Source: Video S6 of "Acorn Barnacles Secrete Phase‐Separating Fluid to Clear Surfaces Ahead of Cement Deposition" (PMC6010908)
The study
The authors settle barnacle larvae on glass-bottomed dishes, rear them in artificial seawater, and image the underside of living, growing barnacles through the glass by confocal microscopy with several fluorescent probes, to follow the chemistry at the interface between animal and surface.

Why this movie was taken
It is a short, fast recording at the growing margin (leading edge) of the base and the neighbouring glass, where biofilm and microbes are present. Barnacle #4, an adult 8 weeks after metamorphosis, is kept in seawater containing DAPI (nucleic acids, blue), Bodipy 493/503 (neutral lipids, green) and Alexa Fluor 555 NHS (a primary amide probe marking protein, listed as orange; appears orange to red). The cuticle can also autofluoresce in the blue channel. Single panel, 40× oil objective, field 318.20 µm wide; one frame every 8 s for about 3 min. No labels, clock or scale bar are visible in the frames supplied.

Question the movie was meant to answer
Over a few minutes, how do the barnacle's margin and the organisms and material on the surface beside it behave?

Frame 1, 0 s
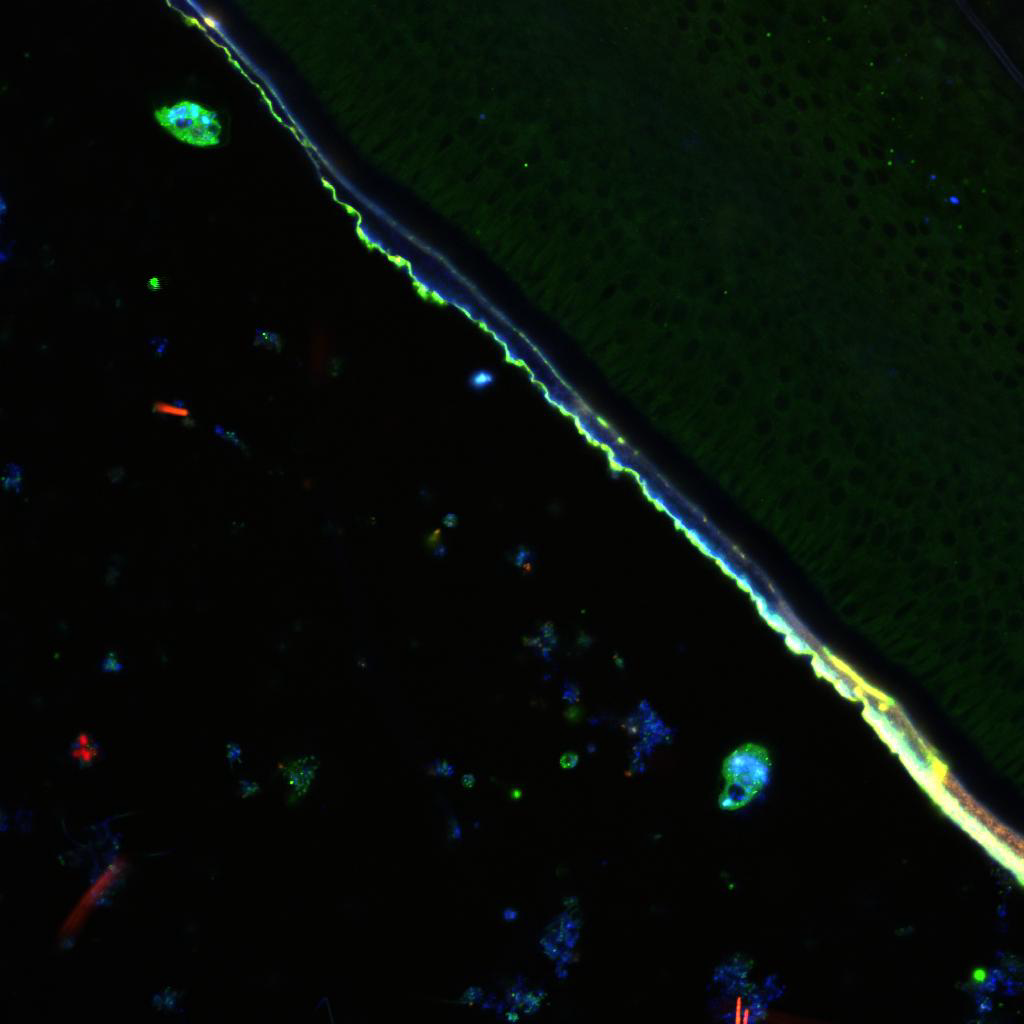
A living barnacle enlarges its base by adding cuticle and calcified plate at the rim, so its edge advances over glass that microbes already occupy. In this species cement genes are expressed mainly in the sub-mantle tissue, and ducts are thought to deliver cement under the leading edge, sheltered from the sea (PMC4619306). Here the mantle epithelium lies inside the margin: faintly Bodipy-stained cells, elongated toward the rim and rounder behind, with dark centres that are probably nuclei DAPI has barely reached. An unstained band separates them from the edge, a thin layered cuticle whose DAPI-channel signal may be autofluorescence. Its scalloped outer lip is rich in Bodipy signal, so neutral lipid borders the open glass, with a narrow dark gap behind it. Along one stretch the NHS protein probe is strong too, so the margin is chemically uneven.

On the glass, DAPI-rich clumps are probably bacterial aggregates in biofilm. The short NHS-channel rods may be diatoms, whose chlorophyll could contribute signal. Two cells about 22 µm long, loaded with lipid droplets and DAPI-positive material, look like grazing protists. A faint outline about 2 µm outside the stained body of one could be an amoeba's clear fringe, though ciliates remain possible. A single frame cannot show movement. The recording tests whether these organisms contact the lip, and whether the margin itself changes within minutes.

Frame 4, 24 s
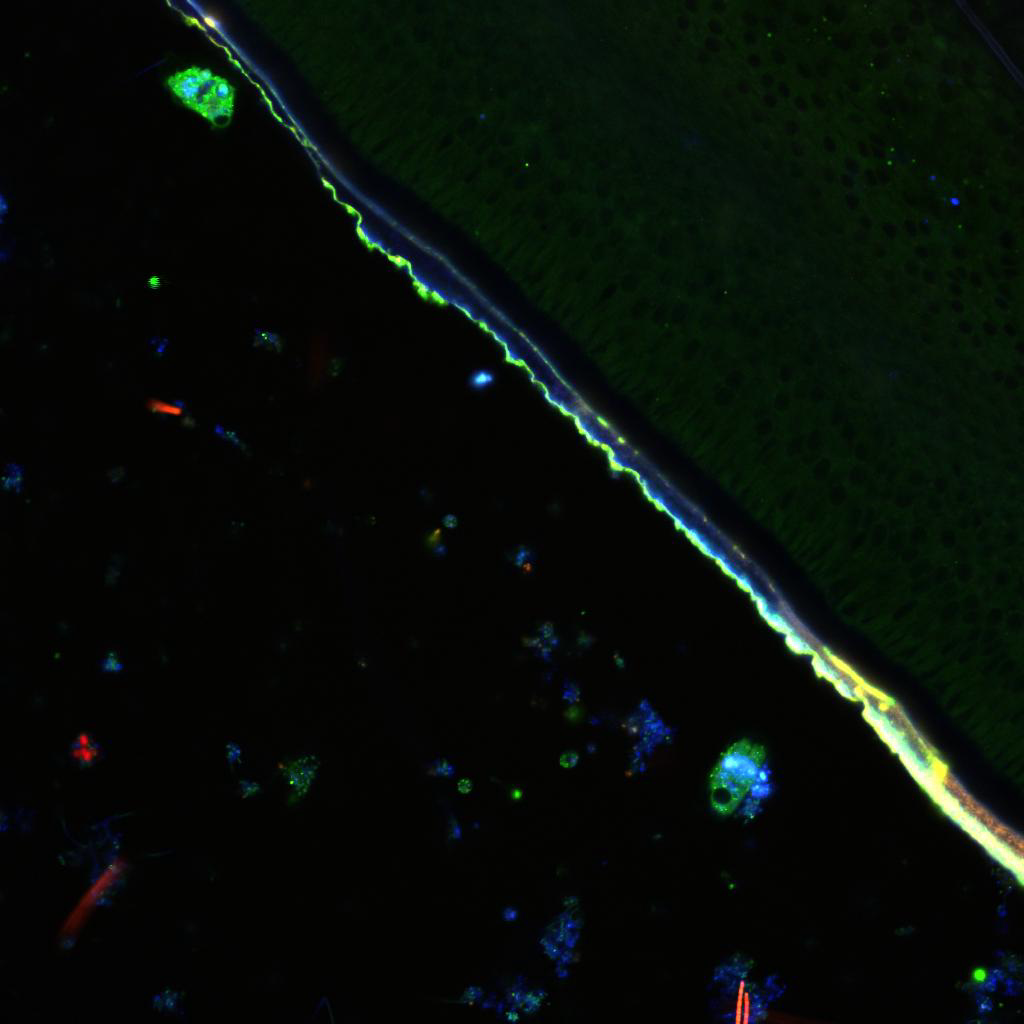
The organisms on the glass are active while the barnacle's margin stays still: its cuticle and scalloped lip keep their form and staining, as expected if growth is far too slow to see in 24 s.

The protist farthest along the rim moves about 10 µm, fastest in the first 8 s, and broadens as it turns; it nears the lip without touching. A dark vacuole now sits near its margin-facing side. This slow, deforming travel (about 0.4 µm/s), with a faint clear fringe around the stained body, fits a crawling amoeba better than a swimming ciliate, though a slowly browsing ciliate remains possible.

The second protist shifts slightly and keeps its vacuole while granular DAPI-rich material appears along its margin-facing side. Probably it is uncovering or handling a bacterial clump, though egestion is possible.

Two parallel rods in a distant clump slide together about 5 µm along their long axis, probably paired chloroplasts of one gliding pennate diatom. Another rod slides about 2 µm, while the bacterial clumps stay attached.

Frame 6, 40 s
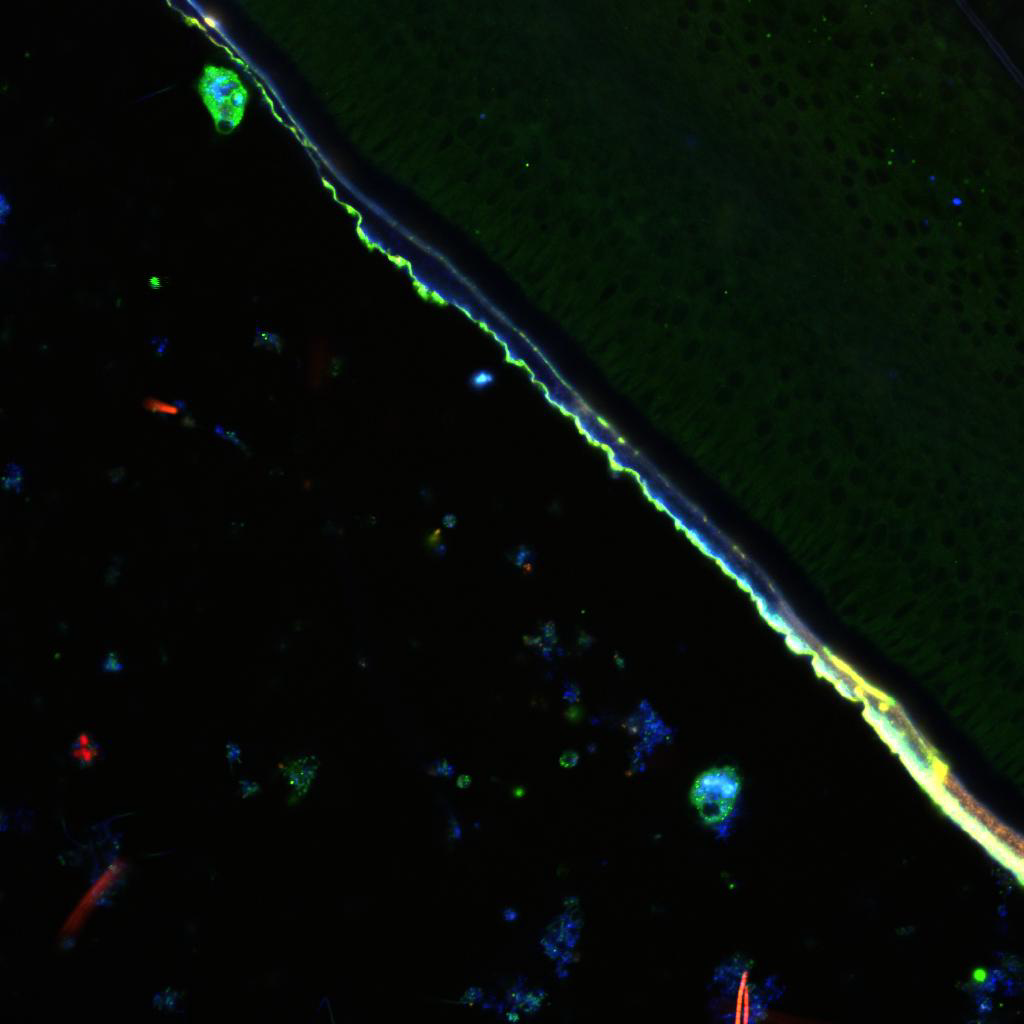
The barnacle's lip proves soft: the first protist now pushes it inward. From 32 s a short stretch ahead of the cell bends toward the cuticle, and by 40 s about 20 µm of lip is displaced by up to about 1.5 µm, narrowing the dark gap behind it. The cell's brightly stained body swings about 6 µm toward the lip but still lies a few micrometres off, so its faint outer fringe is probably doing the pushing. Cuticle and lip elsewhere hold still, which rules out drift of the whole margin. A clear fringe in front of the granular body also favours an amoeba.

The second protist retreats about 9 µm from the margin in 16 s (about 0.55 µm/s), rounding up as it goes. Its DAPI-rich granular material moves too, shifting from the margin-facing side to a short tail and leaving nothing behind. The cell is therefore probably carrying a loosened or sticky clump rather than uncovering an attached one. Less of it now shows, so it may lie under the cell or be being engulfed.

Both vacuoles persist. The paired-rod diatom glides another 3 µm the same way.

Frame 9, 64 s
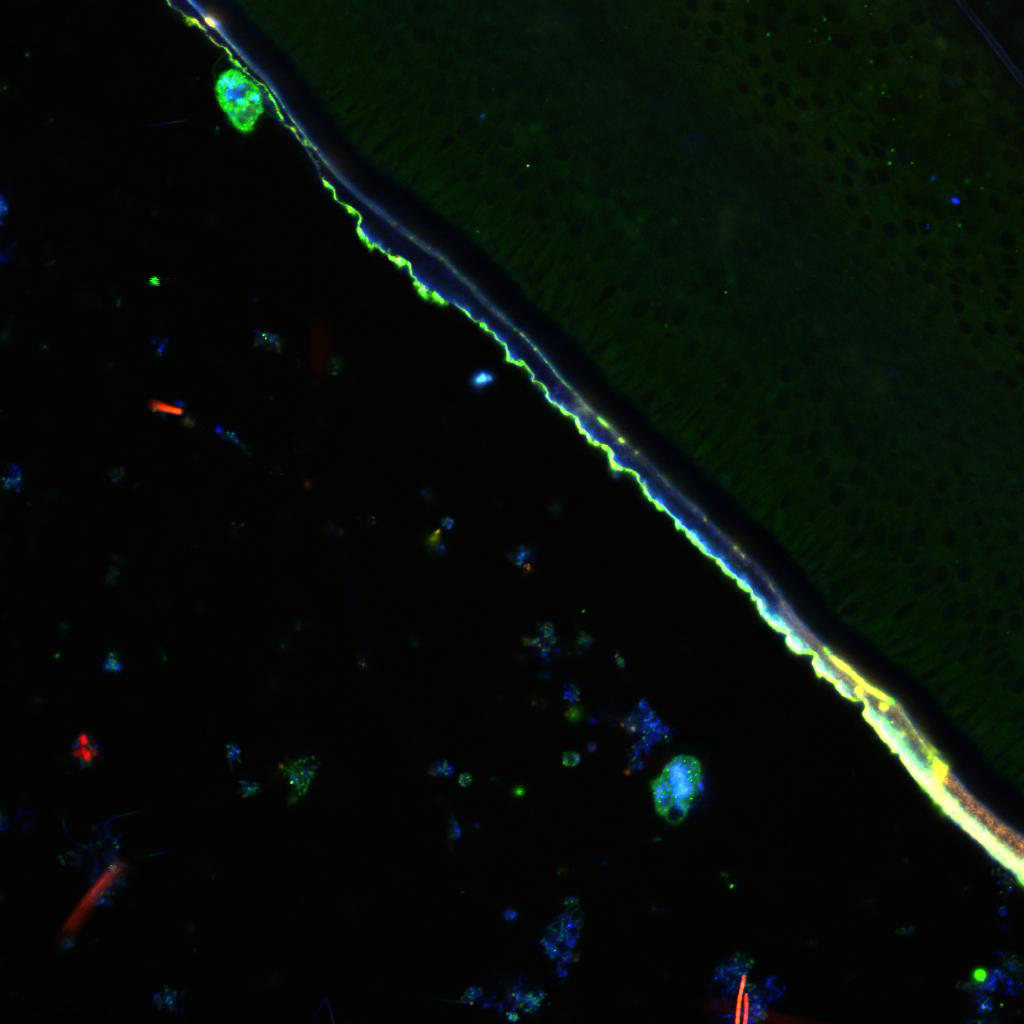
The first protist works along the barnacle's lip, and the dent in the lip travels with it. By 48–64 s the stretch beside the cell is pushed inward by about 1.5 µm, while the stretch first bent has largely sprung back, so the lip behaves as a flexible, elastic flap. At the first contact point the lip looks thin and interrupted, with a small strand turned toward the cuticle. The cell's body advances about 5 µm and no clear gap remains. Its vacuole, plain at 56 s, is missing at 64 s; it may have discharged or shifted out of the plane. The cuticle behind the lip and the epithelium do not move.

The second protist keeps crawling at about 0.5 µm/s, partly away from the rim and partly along it, and now lies close to the next DAPI-rich clump. Its DAPI-rich tail is out of sight by 48 s with none left on the glass, but a DAPI-rich edge shows again on its margin-facing flank at 64 s. That favours material tucked under the cell over complete engulfment. Its vacuole persists, and the clump keeps its outline.

The paired rods reach their farthest point at about 48 s and then start back.

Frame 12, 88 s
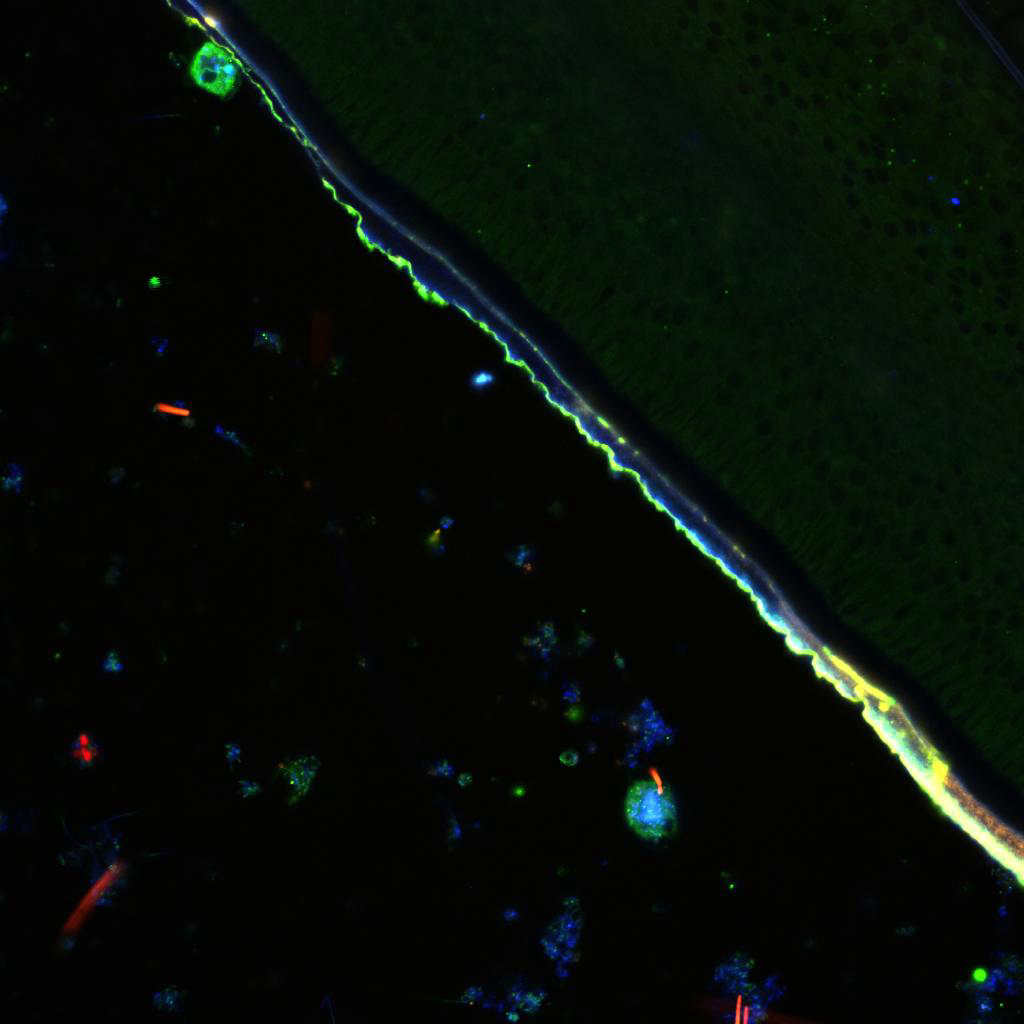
The barnacle's lip springs back as the first protist passes. The stretch held inward at 72 s is almost at its old line by 80 s, while the next stretch, now beside the cell, is pressed in by about 1 µm at 80–88 s. A thin side strand stays at the first contact point, so the lip recovers its position but not quite its form. The cell moves about 12 µm along the lip (0.5 µm/s) and rounds up. Browsing is possible, but removal of lip material is not shown. Dark compartments reappear inside it, more than one and not clearly in the old place, so the vacuole's loss need not have been discharge.

The second protist moves about 10 µm further from the rim, keeping its vacuole. A rod about 7 µm long, probably a diatom or its chloroplast, appears at its clump-facing edge: a faint spot at 72 s, protruding by 80 s, sharper at 88 s. A dim, out-of-focus NHS-channel patch lay there before and is gone by 80 s, so the cell has probably caught a rod lying above the plane rather than egested one. The clump's NHS-positive tip shifts about 4 µm at 80 s, so the cell already disturbs it.

The distant paired rods slide back, by about 6 and 4 µm, which weakens the one-diatom reading.

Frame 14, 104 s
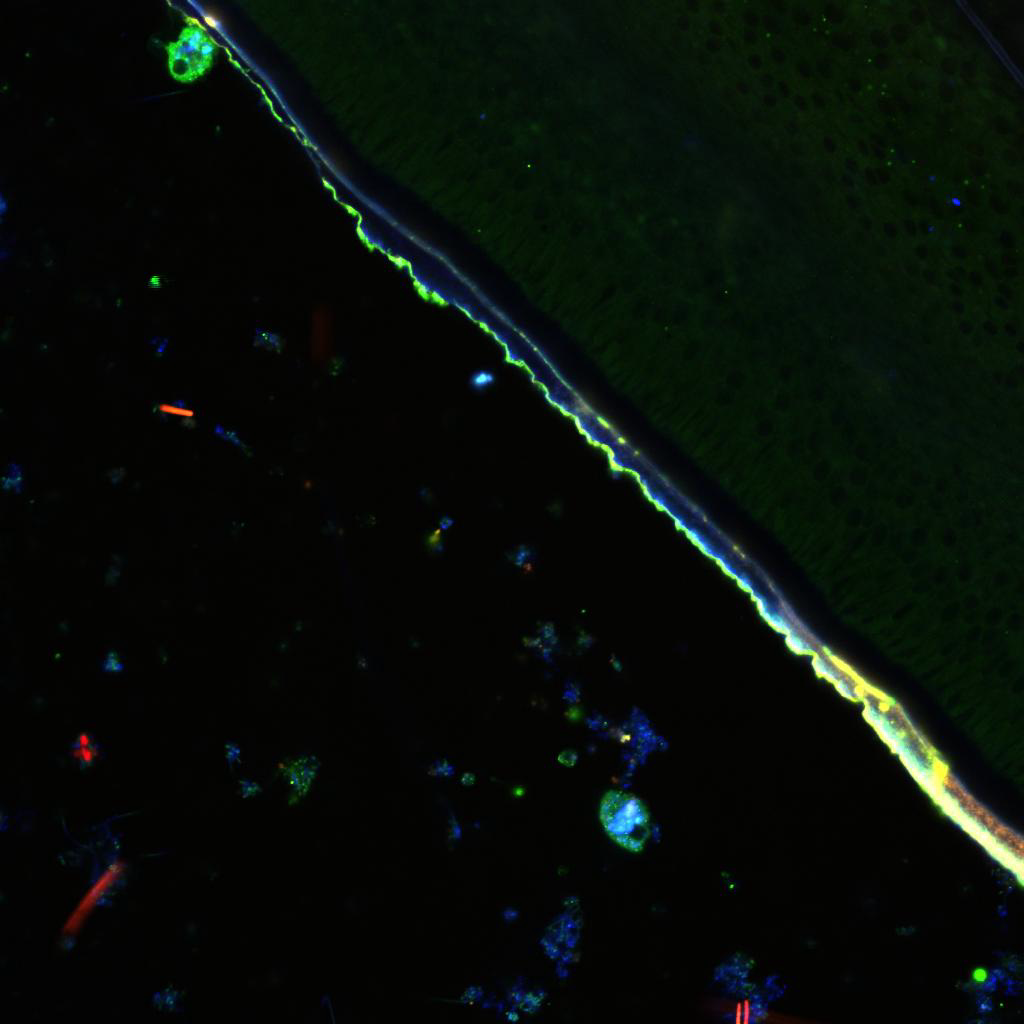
The second protist is still crawling from the rim, about 9 µm in 16 s, and now tugs on the biofilm. The DAPI-rich clump behind it shifts about 3.5 µm after it while neighbouring clumps stay put, and strands of the clump, ending in the NHS-positive tip, reach toward the cell. Extracellular slime or cell extensions probably link them. The rod it held swings round, shows less of its length at 96 s and is gone by 104 s, with none left on the glass. That favours engulfment, although tilting out of the plane remains possible.

The first protist moves about 9 µm further along the barnacle's lip. The lip behind it has returned to its old line by 104 s, after more than a minute of contact, with only the side strand and a slightly fainter stretch at the first contact point. Contact has therefore bent the lip reversibly, without visible tearing along most of it. The cell's dark vacuole grows larger and clearer, which fits a filling contractile vacuole, or one entering focus.

The paired rods slide about 2 µm in opposite directions, strengthening the case for two diatoms gliding against each other.

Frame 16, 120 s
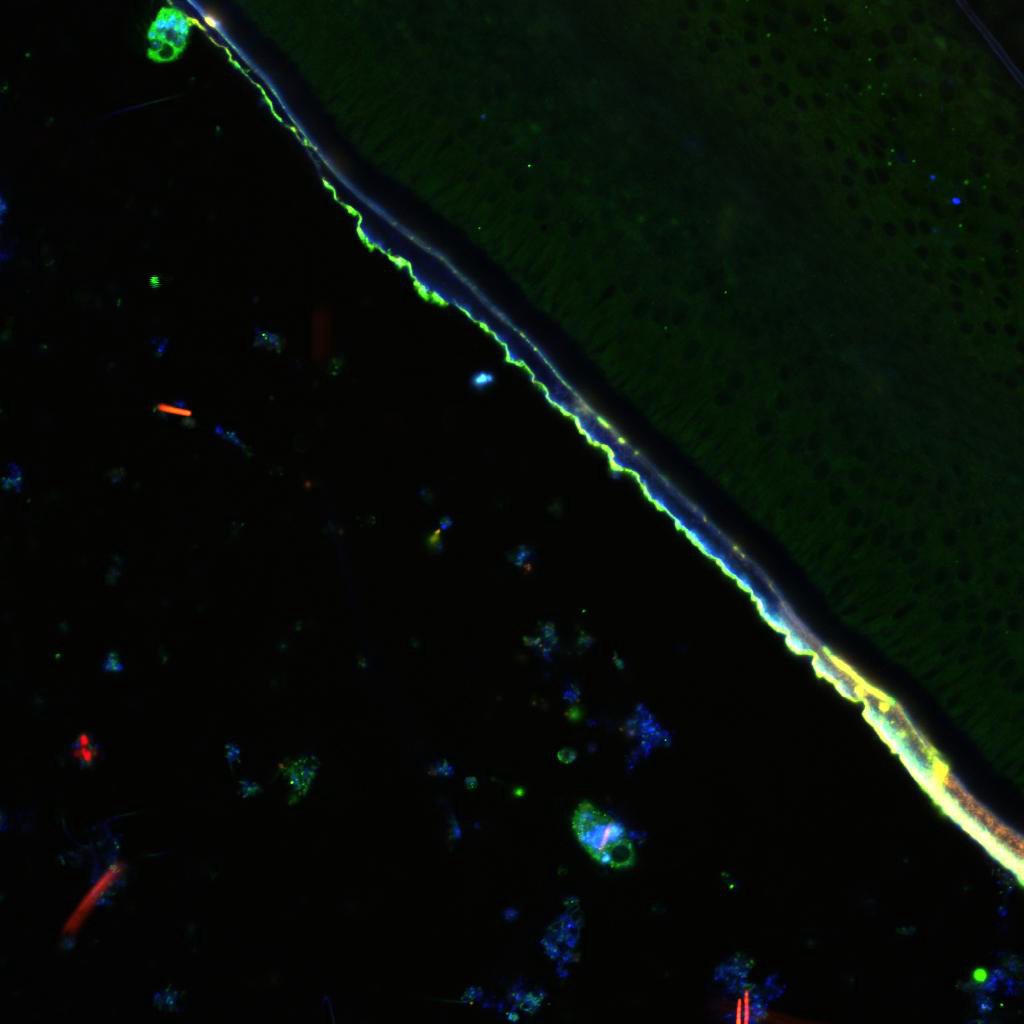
The second protist has probably swallowed the rod, most likely a diatom, and has torn free of the biofilm. A rod about 7 µm long, the length of the one that vanished, reappears within the cell's outline, faint at 112 s and distinct at 120 s, and travels with it over the DAPI-rich interior. That strengthens engulfment, probably into a food vacuole, although one plane cannot exclude a rod held against the cell surface. Its clear, Bodipy-rimmed vacuole persists, without visible emptying.

As the cell crawls another 9 µm from the rim, the strands to the clump disappear and the clump springs back about 2.5 µm, to within about 1 µm of its old place. This recoil supports an elastic tether, probably slime, that has parted. The clump's tail is now shorter and its NHS-positive tip, drawn toward the cell up to 112 s, is no longer on it, so a piece has probably come away. A small DAPI-rich patch still lies at the cell's flank.

The first protist moves about 9 µm further, still touching the lip and keeping a dark vacuole. The paired rods now slide the same way, by about 1–3 µm. The lip it has left shows no further change.

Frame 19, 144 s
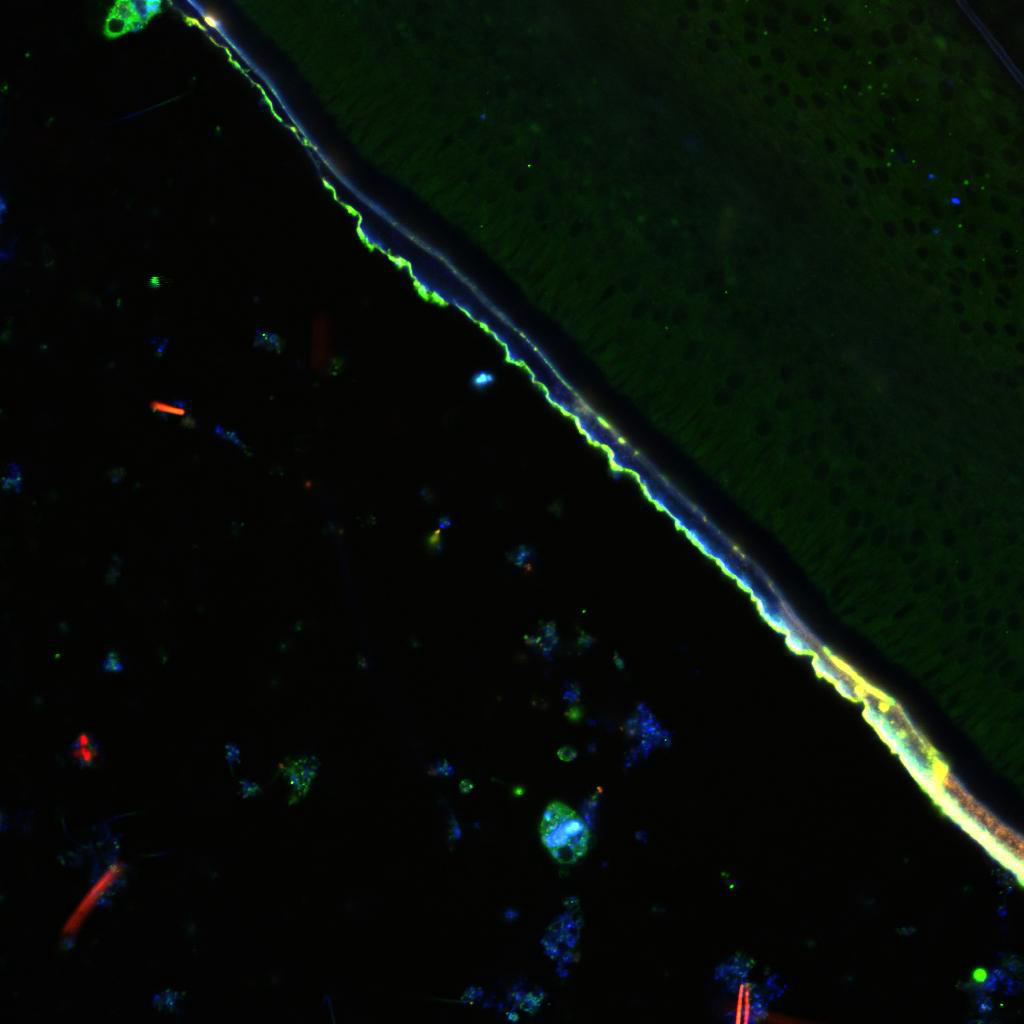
The second protist is dragging a torn piece of the biofilm as it crawls another 11 µm, starting slowly. At 128 s DAPI-rich material with an NHS-positive tip lies in a notch on its margin-facing side, then trails as a strand. That tip matches the one the neighbouring clump lost, so the strand is probably the clump's detached tail rather than egested waste. The tip lags, moving 4–5 µm while the cell covers about 10. A small DAPI-rich patch stays on the glass as the cell leaves it; the cell's rear is drawn out toward the patch at 136 s and rounds off by 144 s, as if an adhesion had stretched and let go.

The swallowed rod is still visible at 128 s and disappears by 136 s, while a bright, elongated DAPI-rich body becomes clear inside, possibly a nucleus or packed food. Internal rotation could explain both, so digestion is not shown. The vacuole looks smaller, without clear discharge.

The first protist moves 12–14 µm, turning away from the barnacle's lip after about 128 s and partly leaving the field. The lip it has left keeps its line. The paired rods advance unequally, about 4–5 and 2 µm, supporting two diatoms.

